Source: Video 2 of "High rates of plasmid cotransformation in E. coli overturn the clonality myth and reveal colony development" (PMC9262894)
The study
The authors transform E. coli DH5α with mixtures of near-identical plasmids, each encoding a different fluorescent protein under the same antibiotic resistance, and follow the fluorescence in cells and colonies.

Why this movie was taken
To follow growth from a single bacterium carrying three high-expression plasmids: Hi→Teal (blue fluorescent protein), Hi→Venus (yellow) and Hi→Cherry (red). The display colours are not stated; presumably blue, yellow and red, with mixed colours where signals overlap. Single panel, confocal, 20x/0.5 lens with 4x optical zoom, cells on agarose under a coverslip at 33-35 °C, refocused by hand every 20 min. There are 22 frames; the related time course was imaged every 20 min for 420 min, which probably applies here. No clock or scale bar.

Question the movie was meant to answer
How do the arrangement of the cells and their fluorescence change over time as the bacteria grow?

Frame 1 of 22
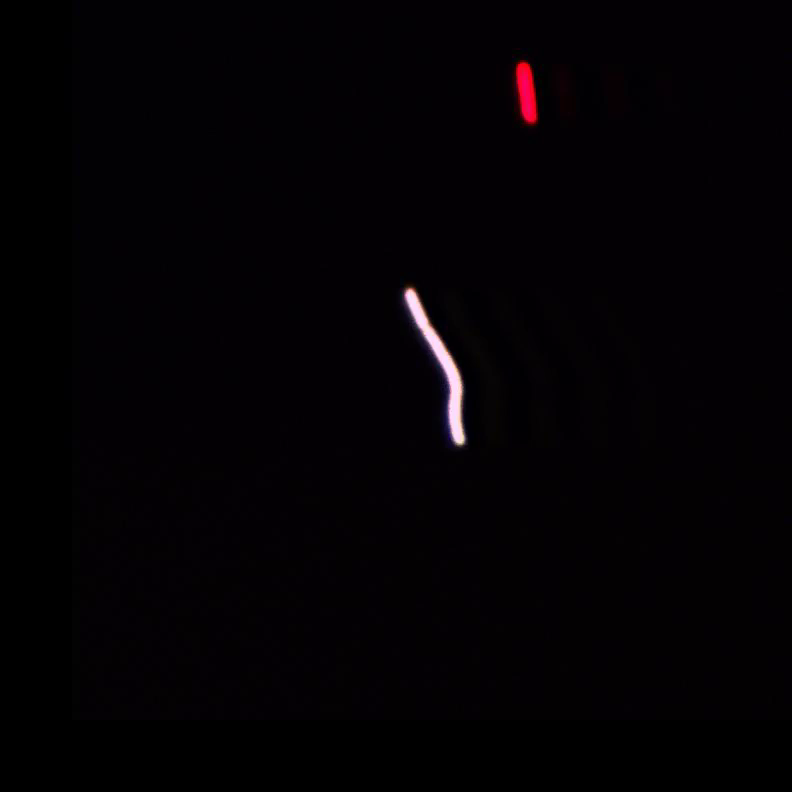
The founder here is an E. coli DH5α bacterium that carries Hi→Teal, Hi→Venus and Hi→Cherry together and expresses all three strongly, since the three signals overlap along its whole length. The plasmids are near-identical, so they presumably share one replication and copy-control system, which cannot tell them apart. Each round, copies are probably picked for replication at random and split between daughters largely by chance. The antibiotic requires only that a cell keep some resistance plasmid, not all three. Mixed cells could therefore drift toward two plasmids or one, as plasmids sharing replication machinery do over generations in other E. coli work (PMC9458437), and the experiment asks whether and how fast that happens as a lineage grows. Fluorescence reports it with a lag, because stable proteins are lost mainly by dilution through growth.

At this point the founder is a bent filament almost three times as long as its neighbour. It is either an undivided cell or a short chain of unseparated ones; a faint narrowing toward one end hints at a division site, but cytoplasmic fluorescence cannot show whether septa are closed. Its near-uniform signal gives no sign of sorting, although saturation could hide unequal ratios. The separate, shorter rod is dominated by Cherry, with a weak signal in the Teal channel and no detectable Venus. It probably lacks the founder's full plasmid set, but it cannot be called a single-plasmid cell.

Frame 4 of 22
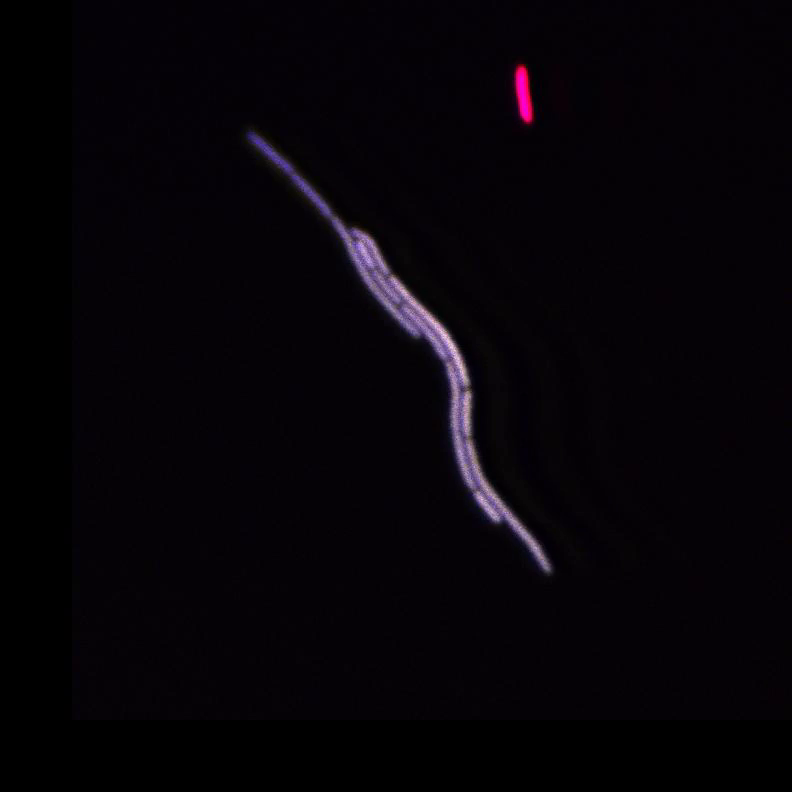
The lineage has entered fast growth: the founder filament has divided repeatedly, and its total cell length has risen about sixfold. One short daughter first slides alongside the filament. Much of the lengthening then comes in one step, roughly tripling, too fast for E. coli in 20 min, so these frames may not be evenly spaced. Pushing end to end, the cells buckle and slip past one another into two or three parallel files, with dark gaps marking divisions.

The cells dim as they grow, while the Cherry-rich neighbour neither elongates nor divides and stays bright. That fits dilution of protein stored in the founder, though photobleaching may contribute. The neighbour is therefore useful as a non-growing reference.

All descendants still show mixed fluorescence, so no sorting to one plasmid is visible. Their overall tilt toward Teal is probably largely imaging, because the non-growing neighbour's Teal signal more than doubles over the same frames. The outermost filament is more Teal-rich than its relatives, possibly an early ratio difference.

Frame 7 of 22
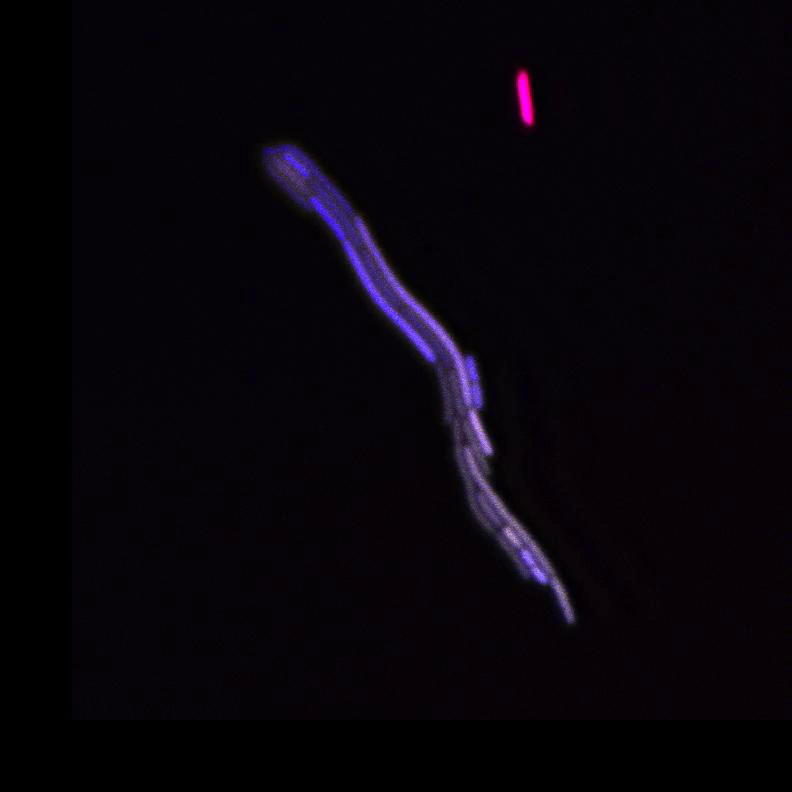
The lineage is now becoming a mosaic, first through unequal growth. Growing cells beside the bend lose more than half of all three signals in similar proportion, as expected from dilution. The file along one flank, a short pair at the bend and a few cells near both ends instead keep Teal and turn progressively Teal-rich. The flank file appears to brighten in Teal by about half, but the non-growing neighbour's Teal rises almost as much, so most of that is probably imaging rather than new synthesis. Its loss of about half its Venus and some Cherry is a real divergence in ratio from the growing cells. The pair at the bend was a single mixed cell, and both halves shift together, as expected if they inherited a Teal-biased plasmid pool. Faster bleaching of Venus and Cherry in slow-growing cells, or differences in expression, could contribute. Residual Venus and Cherry mean that plasmid loss is not shown.

Growth now widens the colony more than it lengthens it, as cells divide and the protruding outer filament is replaced by a blunt, folded tip. That tip contains both mixed and Teal-rich cells, so the filament's earlier Teal tilt was not a reliable sign of sorting. The isolated neighbour still does not grow.

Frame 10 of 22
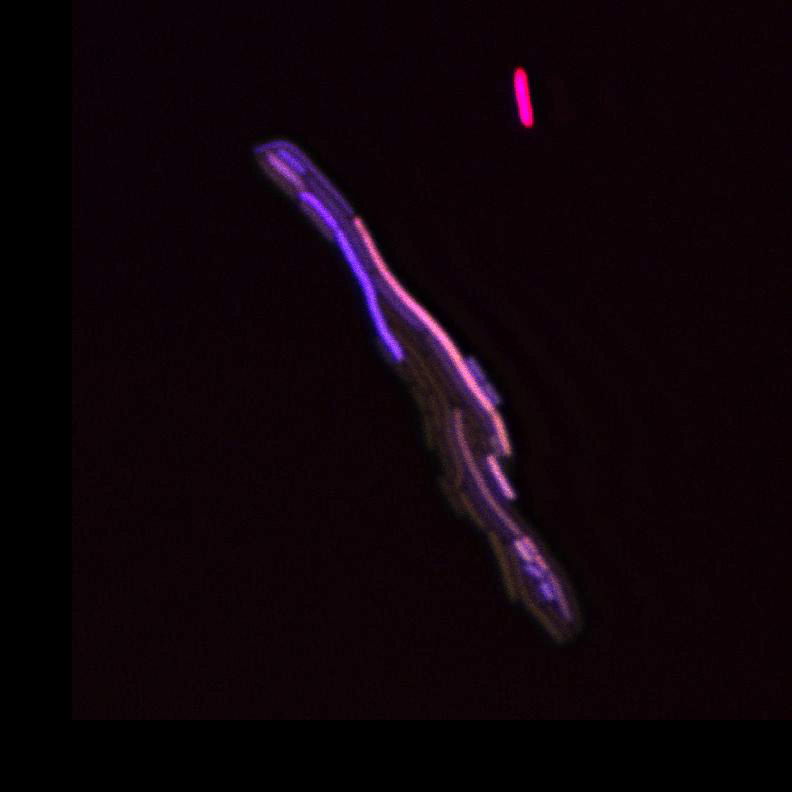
The lineage is now splitting by growth as well as by colour: dim cells make most of the new biomass, filling the flank beside the bend and the far tip, while the brightest cells contribute little. The Teal-rich filament keeps nearly the same length and the Teal pair at the bend hardly lengthens. The long filament on the opposite flank lengthens by a bit over a quarter without visible division, while the colony's area grows by about two fifths to a half. Slow growth lets stable protein persist or accumulate, while fast growth dilutes it; heavy expression may itself slow growth.

Composition still differs between neighbours. The opposite filament and a short rod near its end first gain Cherry gradually, then shift sharply toward it, while the Teal filament stays Teal-rich and some dim flank cells tilt toward Venus plus Cherry. The sharp last step is probably mostly imaging: the isolated, non-growing neighbour loses about a third of its Teal signal at the same moment, as does the opposite filament. The gradual gain and the contrast between cells remain. They fit diverging plasmid ratios, or slower Cherry maturation catching up in slow growers; in other E. coli strains mCherry took roughly 60–80 min to mature (PMC3796512). Complete loss of a plasmid remains unshown.

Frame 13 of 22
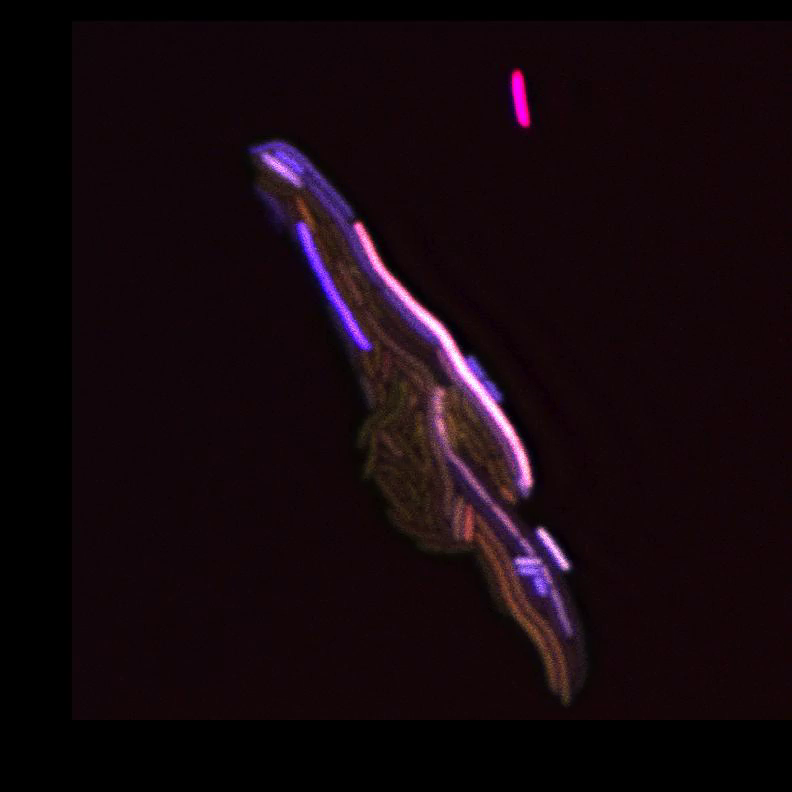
The lineage is now dominated by its dimmest, fastest-dividing cells. After little initial change, growth accelerates into a bulge of short, disordered rods. Others fill the space between the bright filaments and extend the far tip. The bright short rod near the opposite filament keeps its length and is simply carried toward that tip. The opposite filament lengthens by only about an eighth, without visible division, while the colony's area grows by at least half. It also brightens, although growing cells gain Venus and Cherry at the same step, so part of that is probably imaging. This strengthens the link between high expression and poor growth, although cause could run either way: expression burden may block division, or stalled cells may retain more protein.

Fast growers look weak in Teal and vary from Venus-tilted to Cherry-tilted, with a distinctly Cherry-rich rod at the bulge's base. Diverging plasmid pools probably contribute, but faint signal cannot prove Teal plasmid loss. The opposite filament turns back toward an all-three mixture, which confirms that its last jump toward Cherry was not a lasting change in composition. The Teal-rich "filament" was apparently more than one cell: its upper part separates and blurs, while the lower part barely grows.

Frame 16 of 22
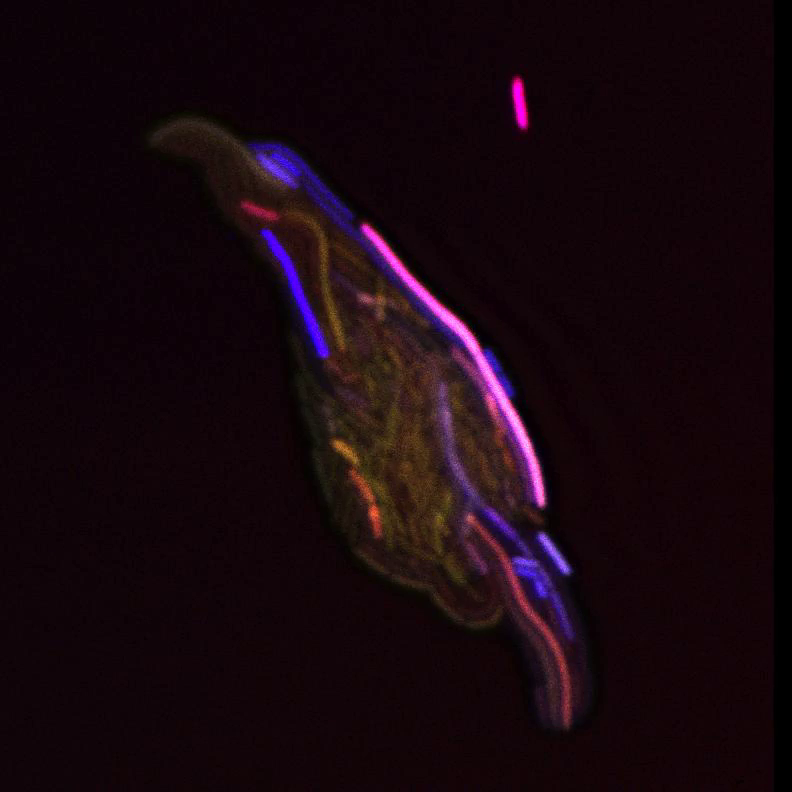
The lineage is now generating contrast inside its fast-growing part. The bulge keeps widening, and among its dim cells a short Venus-plus-Cherry rod and a redder neighbour brighten. The redder one ends as several pieces, as if dividing. Dilution alone cannot brighten them relative to the cells around them, so they probably slowed growth or raised expression. With little Teal visible, they are the best candidates yet for a two-plasmid state, though loss is unproven.

Bright, poorly growing cells instead appear to lose Venus together: the opposite filament shifts toward Teal plus Cherry, short rods near the far tip turn bluer, and the Teal filament's Venus drops out. Independent plasmid sorting would not synchronise them. This is probably largely an imaging shift, because in the companion recording of this lineage with separated channels the opposite filament is still one of its brightest Venus cells at this time. Its lead over the growing cells does shrink, mainly as those gain Venus. Colour in stalled cells therefore reports plasmid content poorly.

Growth also drives mechanics. The Teal-rich filament buckles, then straightens at unchanged length as neighbours push it outward. Beyond the bend, dim cells emerge as a blurred plume, perhaps out of focus. The opposite filament barely lengthens.

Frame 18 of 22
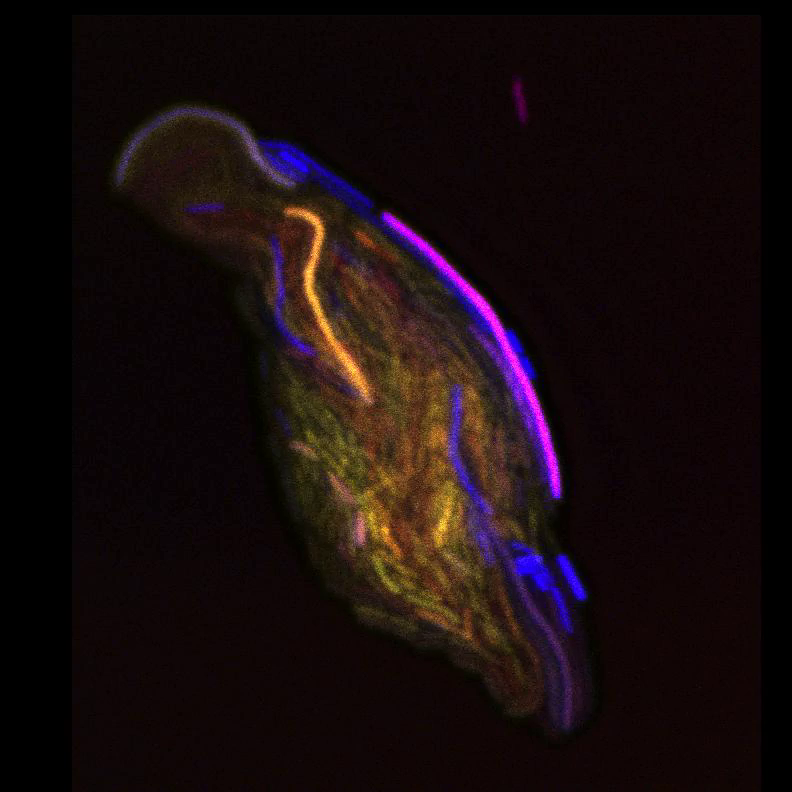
The lineage now expands mainly through its dim, dividing cells, by very roughly a third to a half in area over these two steps. They widen the bulge and fill the plume beyond the bend, bowing a lengthening filament around its rim. The opposite filament barely lengthens but is bent into a smoother arc by growth behind it.

Stalled cells change state abruptly. Venus first rises in nearly every cell, which is probably imaging, then in one step collapses in the opposite filament and the short far-tip rods while growing cells keep most of theirs. Teal and most Cherry stay in the opposite filament. No division separates these states, so bleaching without replacement, or damage or acidification in stalled cells, is likelier than plasmid loss.

The isolated neighbour fades sharply in both Cherry and Teal, and the Teal filament bends, thins and fades at unchanged length. Leakage from dying cells is possible, as is local defocus; other cells stay bright in Teal, so this is not global dimming.

One sinuous filament brightens in Venus plus Cherry while lengthening by roughly half, with no visible division. Dilution would dim it, so it is probably making both proteins fast while division is blocked. Bulge rods show Venus- and Cherry-tilted cells side by side, supporting diverging plasmid ratios. My two-plasmid candidates now look pinker, suggesting some Teal, if they are the same cells.

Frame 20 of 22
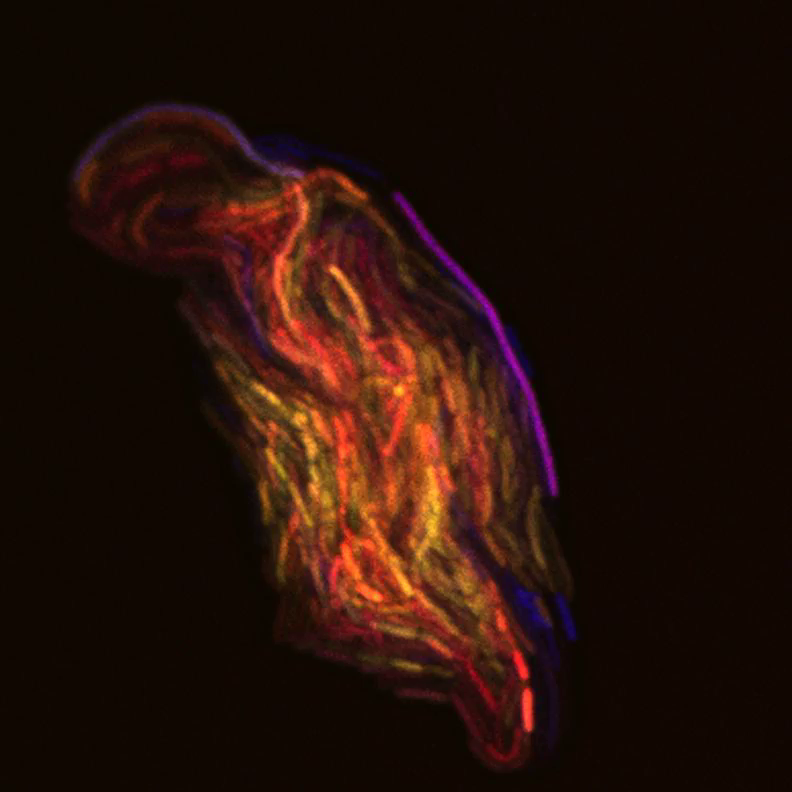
The lineage's formerly dim majority is now becoming its brightest population: bulge cells brighten first in Venus and Cherry together, then mainly in Cherry, while the colony spreads outward only modestly. Growth is probably slowing, so new protein accumulates instead of being diluted, with slower-maturing Cherry following Venus. Higher gain or sharper focus may contribute, but the opposite filament loses about half its Cherry signal at nearly unchanged length, so a uniform Cherry boost cannot explain it. Growing and stalled cells are moving in opposite directions in Cherry, as expected if only the growing ones keep making it. A file of short Cherry-rich rods also lights up at the far tip, beside fading Teal cells.

Teal appears to fade in nearly all the stalled cells, but this is largely imaging: in the companion recording of this lineage with separated channels the opposite filament stays bright in Teal. The isolated neighbour is different. It disappears in every channel while others remain, so it has probably lysed, leaked or left the focal plane.

Among growing cells, Cherry-tilted and Venus-tilted rods lie interleaved, consistent with diverging plasmid pools. The plume now shows distinct Cherry-tilted cells and stretches its rim filament. The sinuous filament dims and its lower end merges with neighbours, so its division cannot be judged.

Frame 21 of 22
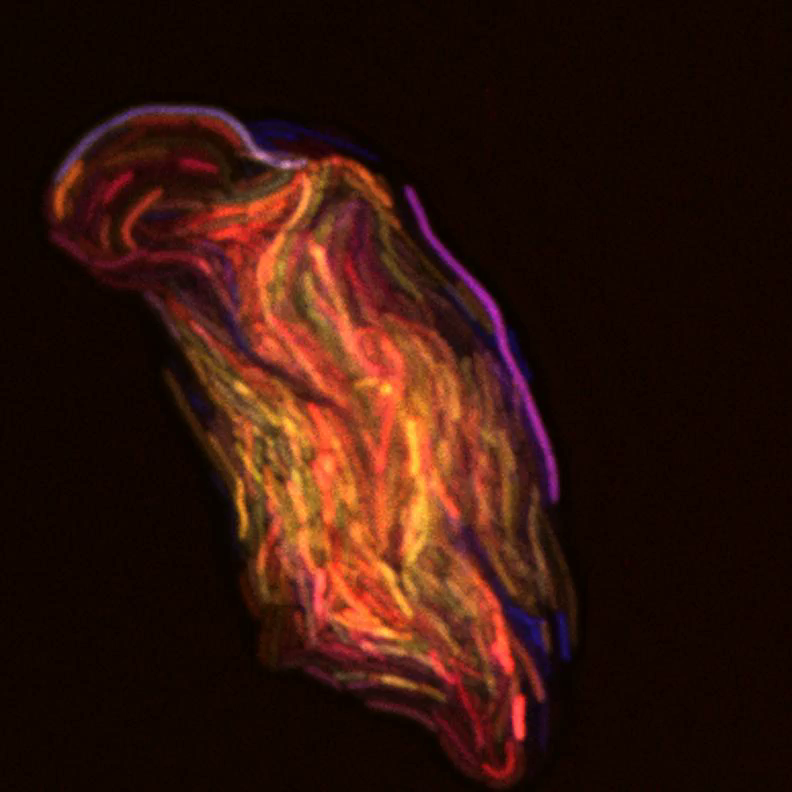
The lineage is still expanding, but only modestly: dividing cells push the bulge flank and plume outward, while the centre fills with closely packed, overlapping cells. Their outlines blur together, so the colony is probably starting to stack in layers under the coverslip, and some apparent colour mixing may be neighbours superimposed. The opposite filament keeps its length but its upper end is bent into an S, as expected if growing neighbours load a stalled cell.

Growing cells gain a further quarter to two fifths in all three signals, while the opposite filament barely changes in Cherry or Teal, so a display-wide change cannot explain all of it. Stacking, continued synthesis or both probably contribute. The plume's rim filament brightens while lengthening by roughly a quarter, so it is a growing cell that is still making protein, unless focus sharpened there. The short stalled Teal cells at the far tip stay dim.

Venus- and Cherry-rich cells remain side by side, some in short files of similar cells, which fits daughters inheriting similarly biased plasmid pools. Most still combine both proteins, so sorting looks partial. Pinker cells at the bulge's base suggest that some retain Teal.

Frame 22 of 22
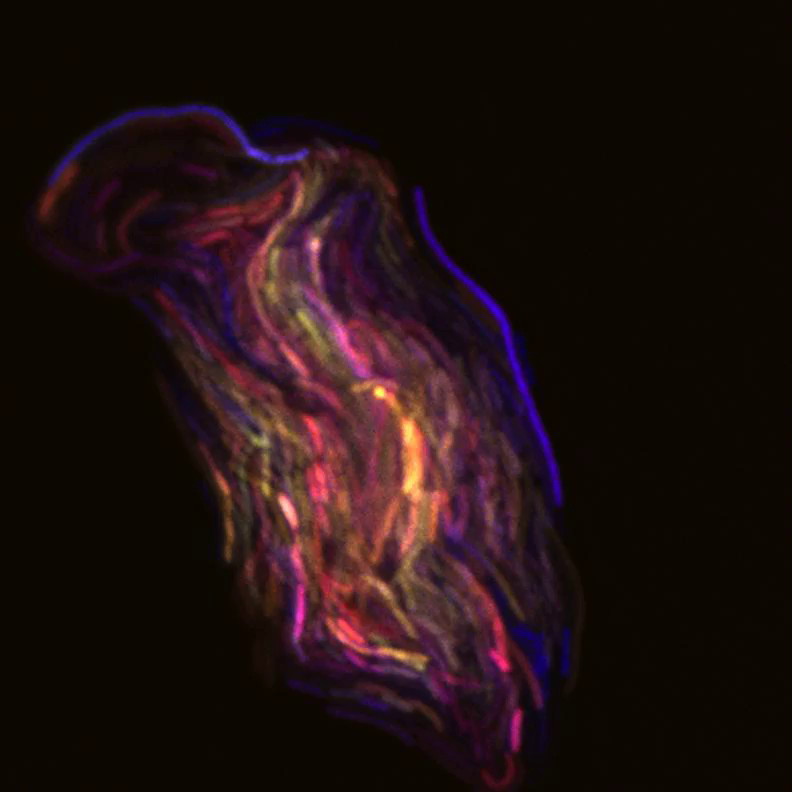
The lineage barely grows over this last interval: the outline, the plume and the stalled opposite filament keep nearly the same size. Cherry appears to drop across both growing and stalled cells along with the background, far too fast for dilution or plasmid loss. It is an imaging change: in the companion recording of this lineage with separated channels, Cherry hardly changes in either group. The growing cells' rise in Cherry up to frame 21 therefore stands.

The contrast between cells survives, and is easier to read. A thick central cell or overlapping group stays rich in Venus plus Cherry, Cherry-rich rods lie nearby, and a file at the bulge's base combines Cherry with Teal. Many growing cells now show Teal. The separated channel shows it throughout the colony, brighter than before relative to the opposite filament, so Teal-expressing plasmids were probably retained and apparent Teal loss was unreliable.

One mixed founder has thus produced a mosaic of unequal protein ratios, with similar cells often in short files. Random plasmid replication and partitioning probably contribute, as do growth differences and stored protein. Most cells still mix signals, so sorting looks partial, and no cell is shown to hold a single plasmid.

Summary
One E. coli filament carrying Hi→Teal, Hi→Venus and Hi→Cherry grew into a packed, bent colony with unequal protein ratios. Times assume 20 min per frame, which is uncertain. The founder showed all three proteins along its length at 0 min. By about 60 min (frame 4) its descendants had lengthened roughly sixfold in total, buckled into parallel files and dimmed, as expected if growth diluted stored protein. By 120 min (frame 7) growing cells had diluted all three proteins, while slower relatives kept Teal and became Teal-rich. From 180 to 300 min (frames 10–16) dim cells made most new biomass, while bright filaments grew little and were bent or carried by their neighbours. Around 340 min (frame 18) stalled cells abruptly lost Venus, and later Cherry, while growing cells brightened. By 380 min (frame 20) the colony held interleaved Venus- and Cherry-tilted cells; its outline barely changed over the last interval. Near-identical plasmids are probably replicated and shared between daughters largely at random, so their ratios drift. Fluorescence also reflects growth, protein age and imaging changes, so it tracks plasmid content loosely.

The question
The movie answers partly. It clearly shows the arrangement: a single filament (frame 1) becomes aligned files (frame 7), then a wide bulge with a bent plume and stalled filaments along its edges (frames 16–22), probably stacking in layers late. It also shows uniform mixed fluorescence becoming a mosaic, first evident at frame 7 and richest in frames 20–22, with similar cells often in short files. That fits inherited, diverging plasmid pools. It does not show that any cell lost a plasmid: most cells still mix signals, and Teal is visible through the growing colony at the end. Several shared colour shifts (frames 10, 16–17 and 22) are probably imaging, since growing and stalled cells change together or the separated channels do not follow.

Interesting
1. Bright filaments stall while dim relatives proliferate: the opposite filament lengthens by under a fifth over frames 10–16 while the colony's area nearly triples. Expression burden may slow growth, as in other E. coli where some plasmids and mCherry expression did (PMC11269670, PMC3796512), or stalled cells may simply retain protein. The association is fairly secure, its direction is not. Compare elongation in lineages carrying low- and high-expression plasmids or an inducible promoter.

2. Stalled cells turn Teal-rich, probably because Teal persists rather than because Teal plasmids win. The opposite filament loses Venus (frame 18) and then much of its Cherry (frame 20) without dividing or visibly growing, and in the paper's other time course a separate bacterium and filament also lose Cherry and Venus but keep Teal. Bleaching without replacement would explain this; damage or acidification could contribute. Confidence is moderate for persistence, low for the mechanism. Measure loss of each protein in translation-blocked cells with and without illumination, and count plasmids by sequencing or digital PCR.

3. The opposite filament keeps nearly its length yet bends into an S as neighbours grow (frames 20–22). It may be a living cell with blocked division, or an inert one loaded by growth; its failure to replace lost proteins favours an inactive cell, but its viability is unknown. Test with membrane and DNA stains, a viability dye and an SOS reporter.

